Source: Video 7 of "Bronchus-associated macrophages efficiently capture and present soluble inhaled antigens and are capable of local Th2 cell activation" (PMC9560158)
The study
The authors use two-photon microscopy of precision-cut, thick vibratome slices of mouse lung, together with flow cytometry, to compare macrophages and dendritic cells (DCs) near the bronchial airways and ask what each contributes to local immune responses.

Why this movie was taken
It is part of the comparison of how the two cell types behave over time in live tissue. The slice is from a naïve mouse (no allergen or inflammatory stimulus) and is kept in warm, oxygenated medium. Green is CX3CR1-GFP, bright in interstitial macrophages that the authors call bronchus-associated macrophages (BAMs); red is CD11c-YFP, bright in DCs; blue is collagen, seen by second harmonic generation. Single panel: a collagen-rich region next to an airway, which is labelled at the left. Each frame is a maximum intensity projection of a 27 µm z-stack. The printed clock (hh:mm:ss) runs from 0 to 22 min; the methods give one stack every 30 s for time-lapse imaging in general. Scale bar 20 µm.

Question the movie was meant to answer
How do the green and the red cells each behave over time in this region, in shape and in position?

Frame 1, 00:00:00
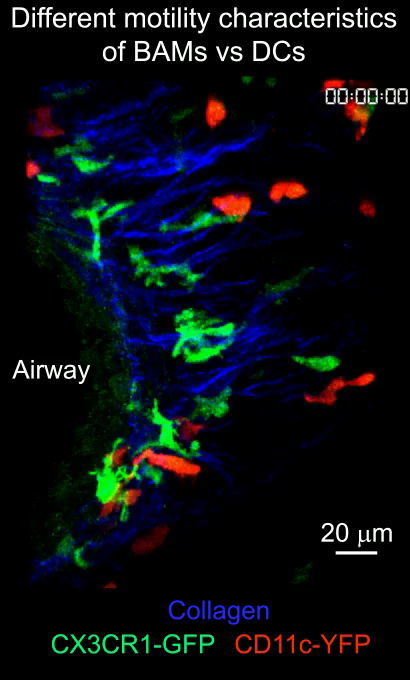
The connective tissue around a mouse bronchus houses two kinds of antigen-presenting cell, which divide the work of sampling what crosses the airway wall. Interstitial macrophages generally stay put, clearing debris and taking up material locally. DCs take up antigen and, once activated, can carry it through lymphatics to lymph nodes to prime T cells. Repeated imaging will test whether those roles show up as different behaviour: a cell can probe by moving its processes around a fixed body, or by moving its whole body through the matrix. This slice is uninflamed, so it gives the baseline.

At the start, CX3CR1-GFP-bright BAMs are concentrated in the collagen sleeve beside the airway, many of them branched, with processes extending between or along the fibres, a shape suited to surveying from one place. CD11c-YFP-bright DCs share this zone but also lie farther out, where collagen is sparse. Several are compact and smooth, while others are elongated, including one beside a branched BAM near the airway wall. Elongation could mean crawling or just squeezing between fibres; one frame cannot say. Nor does this closeness prove contact, since 27 µm of depth is flattened here. Dimmer cells may express less reporter or lie deeper.

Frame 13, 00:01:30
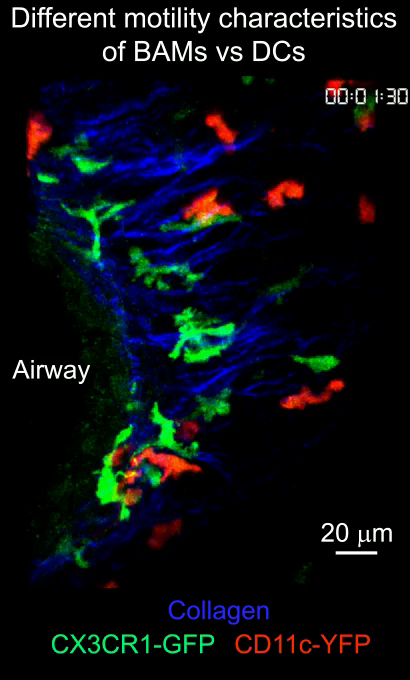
DCs are already crawling through the tissue, while BAMs probe from fixed positions. The elongated DC in the sparse collagen has moved its whole body about 13 µm toward the airway, mostly in the last minute: its front advanced and its rear was drawn in. So here elongation did mean crawling, whereas the elongated DC beside the airway wall has so far mainly changed shape. A smooth DC has turned ruffled and slid some 10 µm along a BAM; their signals now overlap, though touching is unproven. Another has stretched toward a collagen bundle and narrowed at its middle, as if squeezing forward. Such reshaping fits amoeboid crawling, probably actin pushing the front and myosin contracting the rear.

Most BAM bodies stay put, as does the collagen, so slice drift cannot explain the DC movement. The BAMs are not inert: one near the airway wall has lengthened a process along the wall while its body remained in place, presumably surveying its surroundings.

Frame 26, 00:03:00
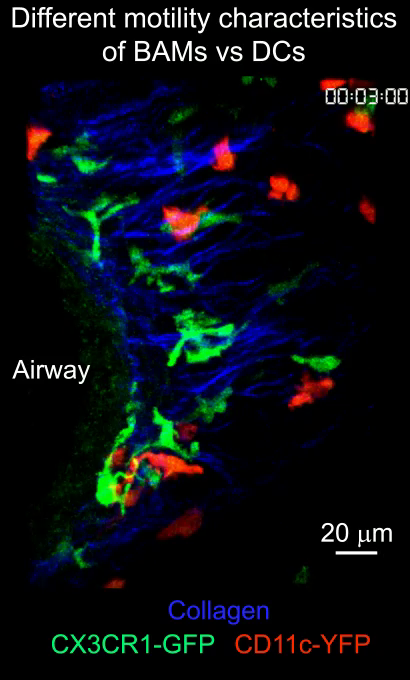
DCs now show a stop-and-go search, with no shared direction. The DC that had stretched toward the collagen bundle first pushed a protrusion across it, then drew its body after, ending compact about 12 µm on. The bundle looks unchanged, so the cell probably slipped through a gap or passed above or below it rather than digesting a path; the flattened depth hides which. The ruffled DC moved a similar distance to the airway-facing end of the BAM it overlaps, so any contact is sliding rather than anchored.

Movement is not constant: a DC in sparse collagen rounded up, then put out new lobes with little net travel, perhaps testing directions. Another, below the cluster at the airway wall, lengthened and moved away from the airway late in the interval, which argues against one common attractant gradient.

BAM bodies remain in place, including the one beneath the sliding DC. The BAM at the wall thinned one process, so its remodelling is local.

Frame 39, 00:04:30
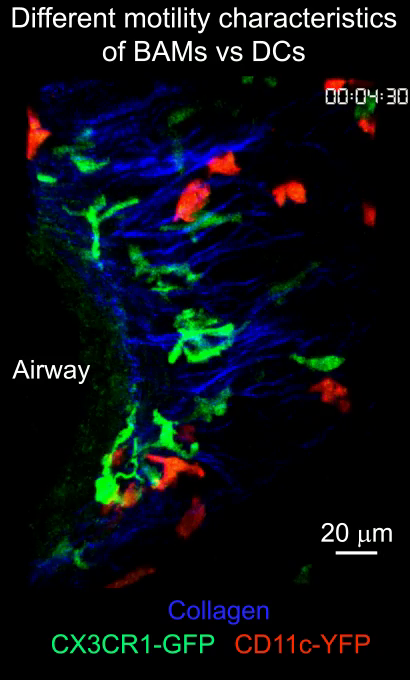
DCs keep crawling, and one DC's encounter with a BAM looks brief. The DC that had been sliding along a BAM spread into two lobes over it, gathered itself, then stretched away. Its centre moved about 10 µm, leaving only its trailing end near the BAM. The BAM stayed put, so nothing suggests lasting adhesion between these two; overlap lasted only minutes, and even that may have been cells passing at different depths. By contrast, a dim DC has stayed beside the lower branched BAM since the start.

Farther from the airway, another DC went from elongated to pinched in the middle to compact, shifting some 10 µm away from the wall, consistent with a front advancing and a rear contracting. The DC that crossed the collagen bundle mostly changed shape, so it is probably pausing. A further DC lengthened into view at the lower edge of the region.

At the wall, the elongated DC withdrew its airway-facing end and became forked with little travel. The neighbouring BAM lost its downward process and reshaped another thin one around a fixed body, so BAM probing is restricted to its processes.

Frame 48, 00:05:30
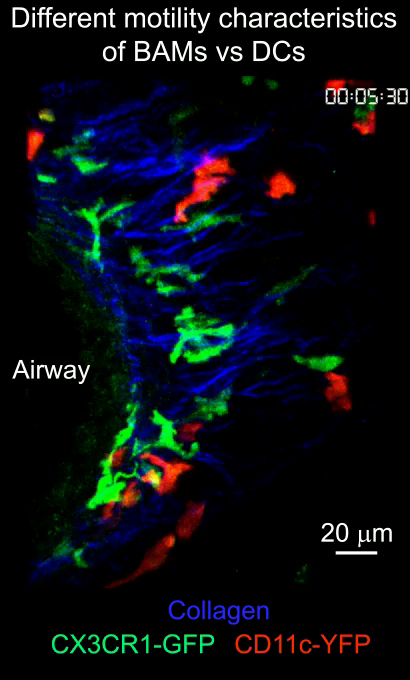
DC crawling now brings cells together, although no DC is seen to settle beside another yet. The DC leaving its BAM pushed its body toward a neighbouring DC while its rear thinned into a tail that stayed near the BAM. The two DCs' signals now merge, which may be contact or just overlap in depth. The lingering tail tempers my earlier point about adhesion: it could be briefly attached, or simply be slow to contract.

The DC at the lower edge advanced its front by nearly 20 µm, close to another DC, while its rear trailed, so it is crawling rather than merely lengthening. The two-lobed DC in sparse collagen became compact again after moving only about 6 µm.

BAMs farther out hold their positions and most of their shape. The BAM at the wall, however, spread its rounded body into an irregular one, so remodelling is not confined to processes. A small cell with both reporter signals has also appeared near the upper airway wall, perhaps co-expressing them.

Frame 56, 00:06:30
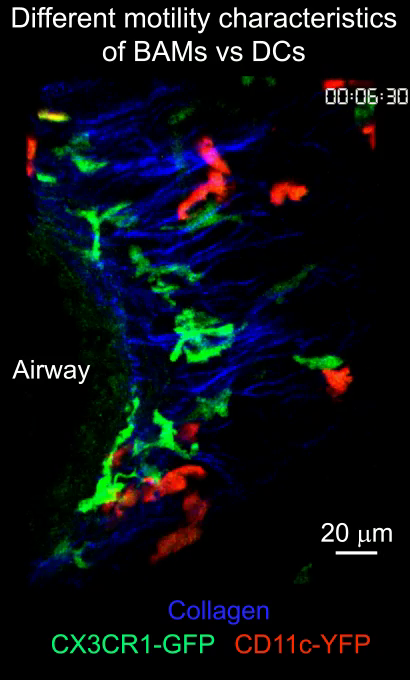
DCs now show the rear half of the crawling cycle, and its timing differs between cells. The DC at the lower edge pulled in its trailing end by about 25 µm, in two similar steps, and its body moved roughly 13 µm farther into the region, as if the rear had let go and contracted. By contrast, the DC beside its BAM has kept its tail end nearly in place, which favours a brief attachment over simple slow contraction, though the tail may be a probing arm.

The DC merged with it, probably the one that crossed the collagen bundle earlier, has sent a front about 8 µm back across that bundle and narrowed into a rod. So the encounter did not halt it, and the bundle is not a one-way barrier. In sparse collagen, another DC notched, then stretched away from the airway with only about 5 µm of travel.

BAMs stay in place; the one at the wall extended a short lobe along it. The cell with both signals lengthened with the two still overlapping, supporting co-expression.

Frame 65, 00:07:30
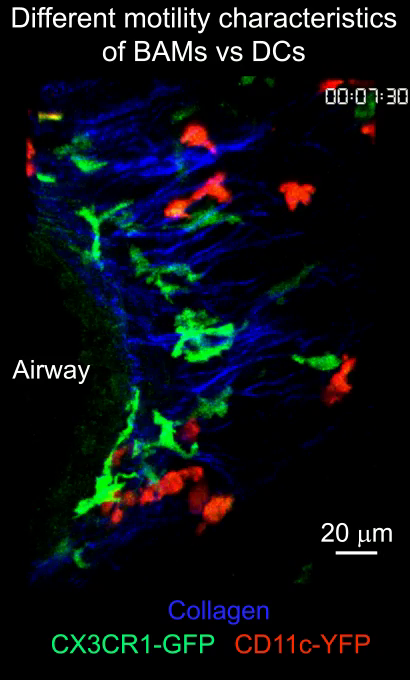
DCs retrace and pass one another here, and one may be reversing direction. The rod-shaped DC at the collagen bundle widened its front beyond the fibres while its rear tapered, then gathered into a rounded body about 11 µm on, leaving only a short tail at the bundle. Such front-first passage suggests squeezing past the fibres; it has probably returned to the side it came from at the start. A gap now separates it from its neighbour, so any contact lasted only a few minutes.

That neighbour's supposed tail has swollen and advanced some 6 µm toward the airway, which corrects my attachment reading: it is more likely a probing arm, perhaps a new front. The DC from the lower edge travelled about 25 µm away from the airway in one minute, sliding past a dimmer DC that barely moved and contracting into a compact, brighter cell beside it. By contrast, the DC in sparse collagen grew a third lobe with little travel, and another stretched past the end of a BAM.

BAM bodies hold their places, showing only small changes at their edges while DCs pass.

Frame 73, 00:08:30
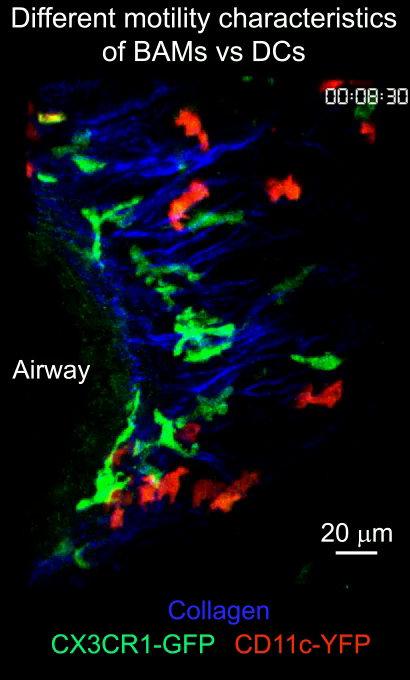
DCs are changing direction here, and the cell I suspected of reversing has done so. The arm it kept beside its BAM thickened and became the leading end, while the end that had met the neighbouring DC withdrew by about 10 µm, leaving a short rod curled around the BAM's airway-facing side. Probably the actin-rich front was re-established at the opposite side.

The DC farther out that had stretched past another BAM's end also turned: it broadened into a wedge, pulled away from the BAM and pushed a front toward the airway, its centre moving some 12 µm. The three-lobed DC first smoothed, then shifted about 7 µm toward the airway, so its probing did lead to travel. At the lower edge, the brighter DC pushed a front about 12 µm away from the airway, while its dim neighbour stayed close behind, so there is still no shared heading.

BAM bodies stay anchored. One at the upper wall brightened along an outward process, which may have thickened or moved in depth, while the lower wall BAM shortened a thin process.

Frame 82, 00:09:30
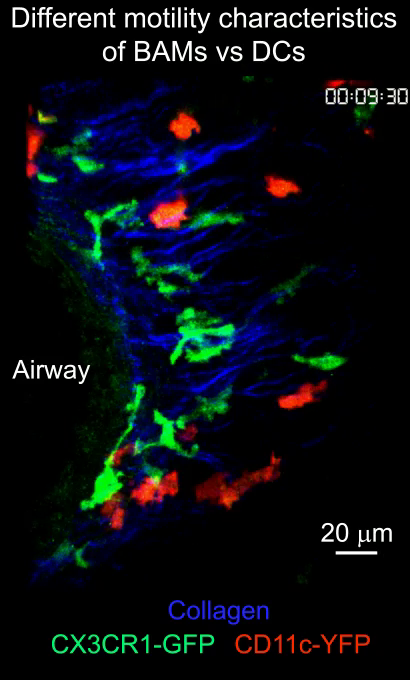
DCs turn their new polarity into travel, so the reversal I described was not just a change of shape. The reversed DC broadened beside its BAM, drew in its old end and gathered into a compact body about 11 µm nearer the airway, now between two BAMs. Both hold position; the nearer-wall one extends a faint prong slightly toward the DC, perhaps by chance.

The DC that had crossed the collagen bundle pulled in its remaining tail and rounded up with little travel, as if pausing after contraction. Farther out, the wedge-shaped DC kept its new heading and moved some 10 µm toward the airway, while the brighter lower-edge DC stretched its front about 12 µm farther from it. That DC's rear still overlaps its dim neighbour, which has hardly moved, so the continuous signal is two cells rather than one long one. Short runs thus persist for a minute or so, but headings differ between cells.

BAM remodelling stays local: the large central BAM lengthened and sharpened a process on its airway side, and the lower wall BAM thinned its long one.

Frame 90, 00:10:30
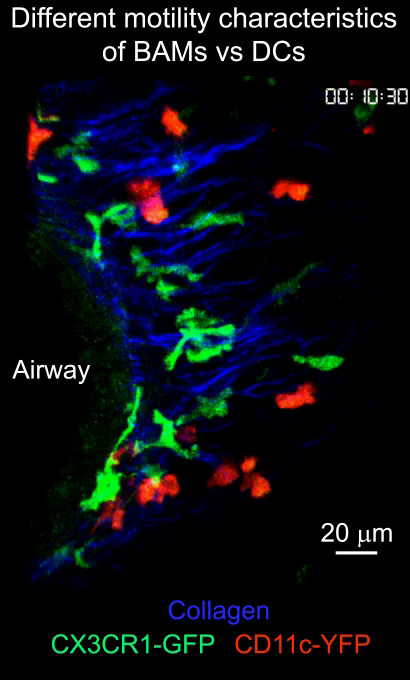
DCs keep alternating between reshaping and short runs. The reversed DC, which sat between two BAMs, first slid toward the nearer-wall BAM, then in the last 30 seconds turned. It sent a broad front obliquely past that BAM and across the fibres, shifting its centre about 11 µm and widening its gap from the outer BAM. The front is dimmer, so it may be thinner or deeper. The DC past the collagen bundle narrowed into a rod and moved only about 5 µm, perhaps repolarising after its pause.

At the lower edge, the stretched brighter DC broke into lobes and gathered at its far end, drawing clear of its dim neighbour, so their overlap led to no lasting pairing so far.

The nearer-wall BAM withdrew its faint prong and closed its outward process into a loop around a fixed base, so the prong did not lead to a lasting association with the DC. The outer BAM, now uncovered, lacks the thin airway-facing process it showed earlier and ends about 12 µm shorter, so it too remodelled without moving its body; the timing alone cannot show that the DC's passage caused this.

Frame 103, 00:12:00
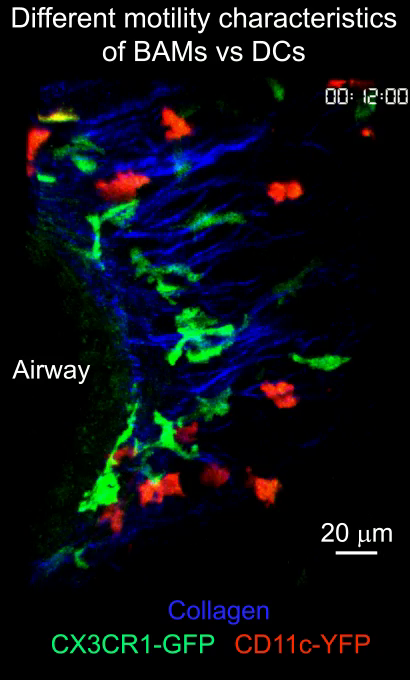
DCs complete another crawling cycle, and the DC that turned past the nearer-wall BAM shows it best. Its rear first narrowed to a point while the body gathered ahead, then the tail was drawn in and the cell stretched out beyond the BAM. Its centre ended about 15 µm farther along, so the dim front was a true leading edge.

At the lower edge, the brighter DC stretched into a rod, then contracted to a compact body some 7 µm farther from the airway. Its dim neighbour drew slightly the other way, widening the gap between them. The wedge-shaped DC became lobed while moving about 8 µm toward the airway, but the DC in sparse collagen rounded up and divided into two lobes with little travel.

The nearer-wall BAM collapsed its loop into one oblique process on a fixed base, as the DC departed; timing alone cannot show a response. The lower wall BAM, whose process along the wall had lengthened by more than 25 µm since the start, began to draw it back, shortening it by about 8 µm. The upper-wall cell with both signals brightened, perhaps by moving more fully into the imaged depth.

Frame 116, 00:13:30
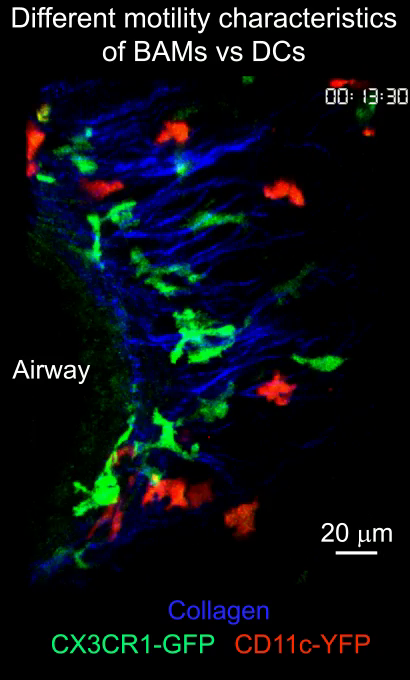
DCs at the lower edge travel farthest, and they reverse course. The brighter DC first pushed out ruffled protrusions, then stretched and gathered itself about 18 µm from its start, back toward the airway and deeper along the lower edge. Its dim neighbour moved about 12 µm by its own route until its signal abutted the DC cluster near the wall, though contact is unproven.

Other DCs mainly reshape: the two-lobed one fused its lobes, then became arched, and the lobed former wedge turned star-shaped. The DC beside the lower branched BAM shrank and faded almost completely, probably crawling out of the imaged depth; that BAM kept its place.

The lower wall BAM rounded its body, then extended a new prong toward the airway, while its long process along the wall went on shortening. A GFP-bright cell cut by the upper border pushed several micrometres into view and has drawn back again; with most of it outside the field, this could be a probing process, a small shift in position or a change in depth.

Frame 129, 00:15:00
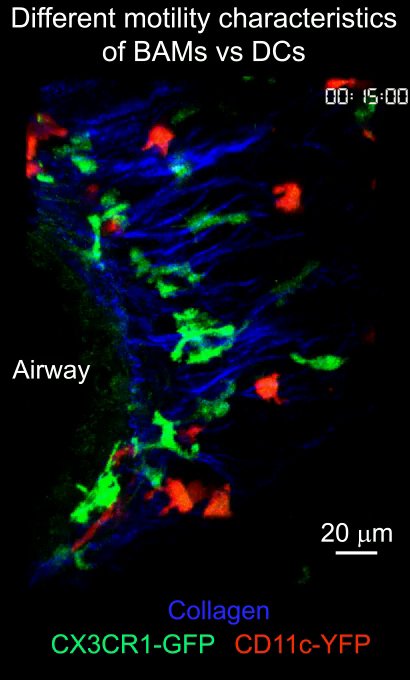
DCs probably move in depth as well as across the slice, so their disappearances need not mean loss. The DC that had faded beside the lower branched BAM has steadily reappeared in the same place, supporting the idea that it had left the imaged depth. Another, beyond the nearer-wall BAM, faded to a speck as a small DC signal appeared over that BAM in the last 30 seconds; it may be the same cell or a new arrival.

The brighter lower-edge DC stretched, then gathered near its dim neighbour, about 14 µm nearer the wall. The star-shaped DC drew its arms into an airway-directed front, then contracted with only some 5 µm of travel, so many protrusions are exploratory. The arched DC merely reshaped.

BAMs keep their places, including those beneath arriving DCs. The lower wall BAM pulled in its long process along the wall by a further 13 µm or so, tip first, while its body flattened along the wall and its new prong shortened. Below it, a different DC from the elongated one folded its fork into one thin extension along the wall.

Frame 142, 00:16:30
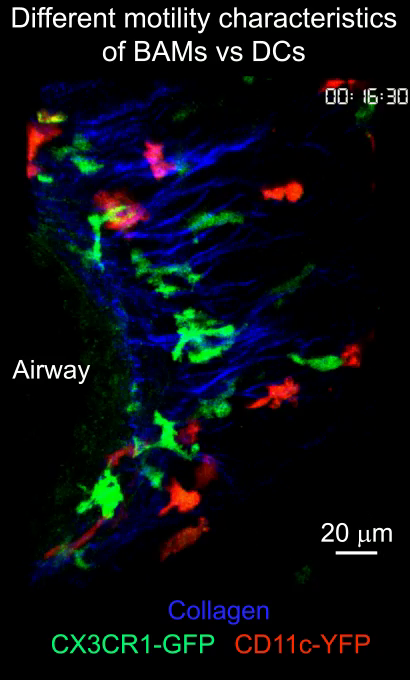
DCs run, turn and regroup, while BAMs remodel in place. The brighter lower-edge DC twisted out of its compact shape, stretched into a rod and slid obliquely wallward and deeper along the edge, ending about 24 µm away. Its dim neighbour left the cluster the opposite way, so their proximity brought no lasting pairing. The former star-shaped DC edged outward with a ruffled surface, then showed a long airway-facing arm, which may be a new front or a trailing tail.

Near the upper wall, the small DC signal grew into a lobed cell beside the BAM while a second signal appeared above. By the end, one broad DC signal surrounded the BAM's process, perhaps two cells merging in projection. Another DC entered from the outer side and now abuts the end of a stationary BAM, though contact is unproven.

The lower wall BAM drew in its process along the wall and rounded up. The DC beside it extended roughly 13 µm along the wall.

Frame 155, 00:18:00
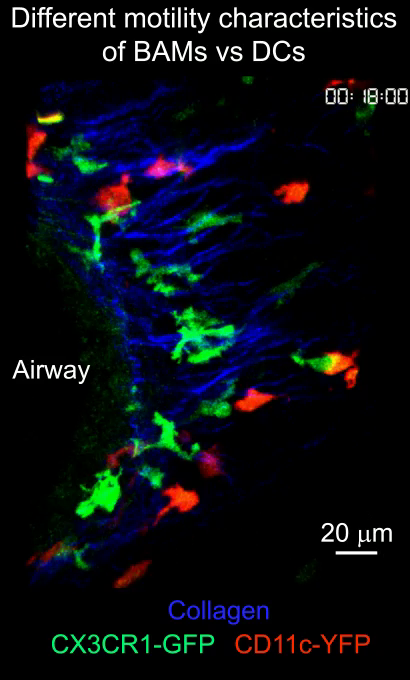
DCs convert protrusions into travel here, while BAMs hold their ground. The former star-shaped DC spread its airway-facing arm, stretched into a two-lobed rod, then drew in its rear and gathered about 11 µm nearer the airway. That arm was therefore a new front, not a tail. The lower-edge DC kept its wallward course for about 30 µm in 90 s, showing that some runs persist even though others quickly reverse.

The DC at the outer BAM's end has moved onto it: their signals now overlap, but the BAM stays put, so this could be contact or passage at another depth. At the upper wall, the broad DC signal resolved into two parts before one lobed body gathered above the BAM's unmoved process; two overlapping cells or one cell's lobes remain possible. Nearby, a DC stretched along a collagen bundle, perhaps using it as a guide.

The DC beside the lower branched BAM is fading again, probably leaving the imaged depth.

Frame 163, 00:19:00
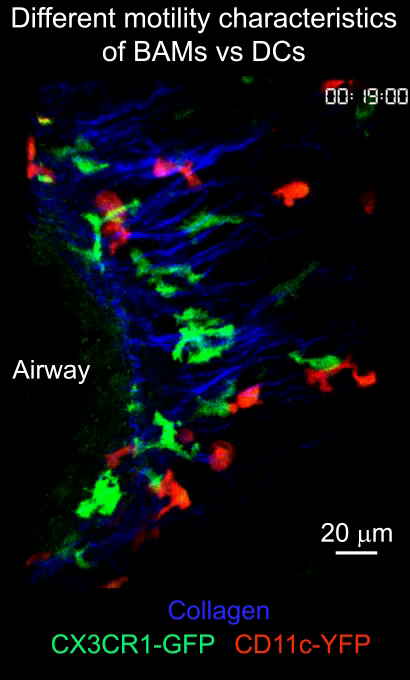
DCs slide over stationary BAMs without displacing them, and such overlaps can be brief or last for minutes. The DC overlapping the outer BAM slid to its far flank within about 30 s, then drew out into a branched body and a compact outer lobe joined by a thin strand. This may be one cell pulled between two fronts, or two cells parting. At the upper wall, DC signal has covered the BAM's unmoved process for more than three minutes and now lies on both sides of it, having spread about 18 µm past it; one DC crossing or two cells would fit.

The former star-shaped DC pulled in its tail, became compact and sent a small knob to a BAM's edge, probably probing. The DC along the collagen bundle turned an arm off it, so any guidance is loose.

The dim DC that left the lower cluster, now near the outer process of the lower branched BAM, brightened, rounded and moved some 7 µm away from the airway. The DC lying directly against that BAM stayed faint and in place, only starting to reappear. Two other DCs are leaving the region, one at the lower border and one along the airway wall.

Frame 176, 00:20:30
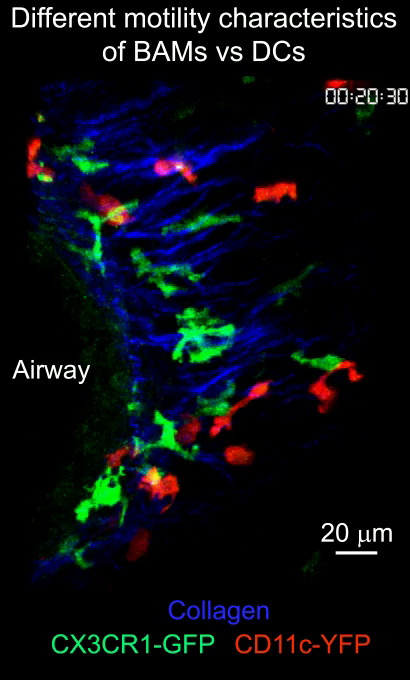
DCs show that a protrusion can become a path or be abandoned. The former star-shaped DC drove its small knob past the BAM's edge as a new front, advancing it about 14 µm. Its rear body has barely moved, so the cell is now a dumbbell some 30 µm long, probably still short of rear contraction. By contrast, DC signal beyond the upper-wall BAM's process drew back and gathered over it. This corrects my suggestion of a crossing: it was more likely a retracted lobe, although a second cell leaving the imaged depth would fit.

At the outer BAM, the strand thickened and the outer lobe drew back about 4 µm, favouring one DC whose two fronts competed. Elsewhere, two DCs each travelled some 8 µm in opposite directions relative to the airway, and the DC against the lower branched BAM brightened again without moving, so its fading was not departure.

BAM bodies hold their places throughout. The lower wall BAM extended thin prongs from a fixed base, and the upper BAM along which a DC slid early on has put its thin airway-facing process back out by about 12 µm, so BAM motility remains local.

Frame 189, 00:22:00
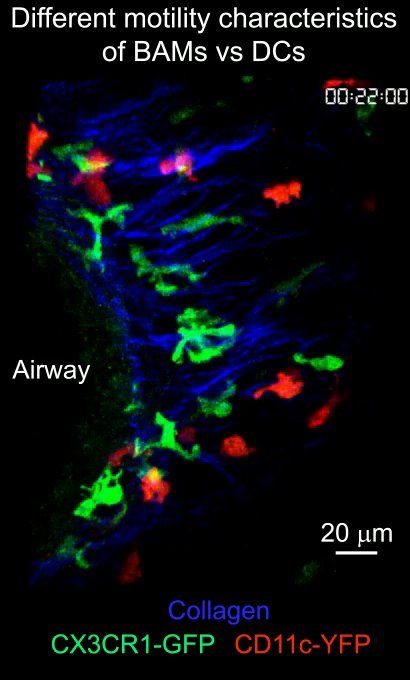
DCs finish the recording by choosing between competing ends. The dumbbell-shaped DC did not follow its airway-facing front, as I expected: it emptied that front into the outer body, pulling the tip back about 25 µm past the BAM and settling some 12 µm farther from the airway with a short tail. At the outer BAM, the DC's outer lobe shrank as the strand thinned, leaving a rod on the inner side. This supports one cell in which one front won, probably as actin growth collapsed at the loser and contraction drew it in.

At the upper wall, DC signal lengthened, cleared the BAM's process after about six minutes of overlap and now overlaps the next GFP-bright cell, about 18 µm away, again without proof of contact.

BAMs stay anchored as these DCs leave; the outer one only rounds its end. Over 22 minutes, then, most BAMs have surveyed from fixed bases while most DCs moved in unaligned runs, usually short, even without inflammation. The dim DC against the lower branched BAM is the clearest exception, never leaving its side. Antigen transfer or migration to lymph nodes is not shown here.

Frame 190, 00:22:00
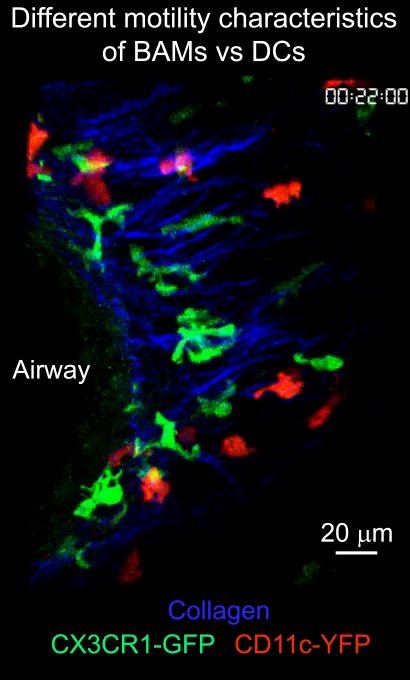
The BAMs and DCs show no change because no biological time has passed: the clock still reads 22:00 and every cell outline is the same, so this is the last time point held on screen. The DCs' stillness therefore does not mean they have stopped crawling. The DC with the short tail and the rod-shaped one near the outer BAM were both reshaping up to this moment, and whether they would next pause, turn or run on is not recorded.

The conclusion stands as before: in this uninflamed slice, BAMs mostly remodel around fixed bases while most DCs move their whole bodies in unaligned runs, many short and some lasting several minutes. This held for only 22 minutes in one region, so slower BAM relocation cannot be excluded.

